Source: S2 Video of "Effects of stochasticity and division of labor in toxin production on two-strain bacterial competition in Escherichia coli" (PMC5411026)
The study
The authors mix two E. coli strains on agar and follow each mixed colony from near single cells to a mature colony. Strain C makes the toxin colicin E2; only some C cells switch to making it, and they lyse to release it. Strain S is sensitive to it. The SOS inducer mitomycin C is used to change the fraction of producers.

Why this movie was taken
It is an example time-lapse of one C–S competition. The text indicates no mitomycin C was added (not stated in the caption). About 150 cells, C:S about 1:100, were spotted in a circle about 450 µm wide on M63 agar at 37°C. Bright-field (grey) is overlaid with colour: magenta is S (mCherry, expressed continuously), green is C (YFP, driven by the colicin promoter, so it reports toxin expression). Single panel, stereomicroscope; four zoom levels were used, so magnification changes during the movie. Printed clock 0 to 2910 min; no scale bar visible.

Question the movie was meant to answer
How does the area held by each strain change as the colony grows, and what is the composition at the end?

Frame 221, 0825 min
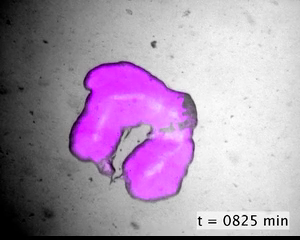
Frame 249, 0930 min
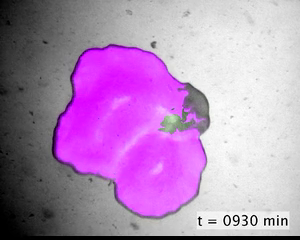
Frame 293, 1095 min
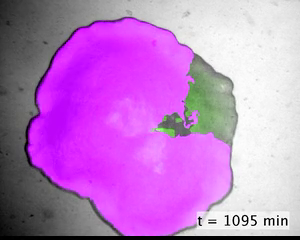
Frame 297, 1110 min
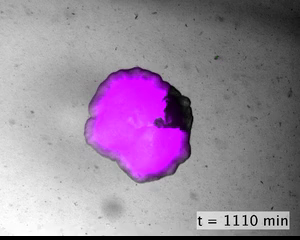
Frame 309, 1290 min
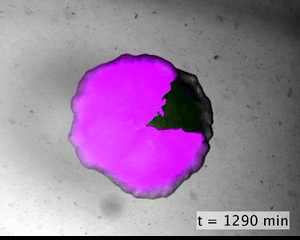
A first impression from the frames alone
An S enclave becomes larger, not smaller, while surrounded by C expressing the colicin promoter. Seen: at constant magnification (975-1095 min) a hook-shaped mCherry remnant stays in one place within the YFP-positive area, and its visible outline thickens and lengthens. Other mCherry strands in the wedge had vanished by 975 min. Established: colicin E2 should kill exposed sensitive cells. Inference: little toxin may actually be released, the enclave may be tolerant or resistant S, stacked cells may be shielded, or dead cells may hold mCherry while the display threshold exposes more of them. Only growth or survival here would be biologically surprising.

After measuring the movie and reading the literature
Magenta hook's apparent growth probably comes from winner-take-all colouring
In one colony, a small patch coloured as toxin-sensitive bacteria seems to grow inside toxin-maker territory, but the spot changes colour back and forth as two fluorescent signals compete for each pixel, so the movie does not show sensitive cells growing there.

The deciding test cannot be run: the movie is a coloured overlay, and raw mCherry and YFP, viability and colicin sensitivity are all missing. What follows concerns one hook in one colony.

The colony mixes toxin-making C cells (YFP from the colicin promoter) and sensitive S cells (mCherry). The first reader saw a magenta hook inside the C wedge get larger between 975 and 1095 min.

The larger outline is real in the display: 24 to 140 px in a fixed box, with drift of 0.3 px or less. But the same box held 222 px at 900 min, so the hook had just shrunk, and it is a free island only until about 1005 min, after which it joins the main S area. Of its 92 final pixels, 84 were displayed green at 975 min. After the gain change, all 104 mapped pixels are magenta at 1110 min, 88 are green at 1170 and all are green at 1230 (about 6% registration mismatch). Magenta, green, magenta, green is hard to read as a growing patch.

The paper's method gives a likely reason. Each pixel is given to the larger of RFP and YFP above very low thresholds, and the signal averages up to 200 layers. At 1110 min most of the C wedge itself is drawn dim purple, so the display can mislabel C.

Several measurements go against a pure artefact. At low gain the hook is a local mCherry maximum, 115-147 against 40-60 beside it, although the C hub reads 95-130. Its chroma and summed magenta rise. Magenta haze over agar is strong in S1 but absent in this movie, so glow is weakly supported. Grey patches in the hub could mean equal or saturated channels, but pixels that turned grey had less green excess than those that stayed green. C cells covering the hook after 1110 min could also cause the last flip. A mixed or buried S remnant, alive or dead, fits; whether it gained mCherry is untested.

One of four other movies, S3, has an S remnant with a late rise, 103 to 136 px, resting mainly on the last value.

S2B in the paper shows this colony, with a jagged inner wedge at 18.5 h and a clean one at 48.25 h; several other figures were not opened. Survival of S near C without inducer would be ordinary: the paper reports limited toxin action, and PMC4032534 reports finite toxin range. I judge the growth a colouring artefact on a real remnant, about 75% likely.

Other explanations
1. Surviving S growing behind or beneath C (shielded, little toxin without mitomycin C): about 12%. For: local mCherry maximum at 1110 min; rising chroma; joined to the main S area from 1020 min. Against: 88 of 104 pixels green within 60 min of 1110, though overgrowth by C could do that; adjacent borders move 2 px or less over 1020-1095.
2. Dead or arrested S retaining mCherry: not excluded and compatible with the main reading as the source of the signal. As sole cause of the growth about 5%.
3. Optical glow with no S cells there: about 5%. For: haze over agar in S1. Against: no displayed haze in this movie; local maximum parted from S by a valley.
4. Resistant or tolerant S mutants: about 2%. Against: no outgrowth; the mapped site is displayed as C from 1230 to 1590 min. Not tested directly.
5. Drift or repeated frames as the cause: rejected. A slight focus change was not measured separately.

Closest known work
Nearest: PMC5411026 (source, opened): same colony in S2B, the classification rule, limited toxin action at 0 mitomycin C; enclave not discussed in passages read.
PMC4032534 (opened, one passage): sensitive cells survive behind dense resistant cells because colicin range is finite, and can form sectors. Same kind of range expansion; differs in needing a third strain and in concerning real sectors.
PMC4161892 (opened, passages): on sugars colicin killing is minimal and strains coexist at micrometre scale; differs in microfabricated habitat and no enclave growth.
PMC4353708, PMC7055308 (not opened; search abstracts): toxin expression and release dynamics. PMC7274471 (not opened; abstract): dead-cell barriers against a contact weapon, analogous only.
Left as new: nothing biological; only a caution about reading small islands in these overlays.

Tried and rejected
Drift and repeated frames (rejected). Uniform lowering of the magenta threshold: rejected as the whole account, since borders moved 2 px or less over 1020-1095 while the hook box doubled from 68 to 140 px. Pure glow: rejected as the whole account (no haze in this movie). First registration across the zoom change was visibly misaligned and redone on the wedge seam. Proof that grey hub pixels are saturated in both channels: failed, and one comparison speaks against simple saturation. Literature searches for colicin-sensitive enclaves gave only general matches.

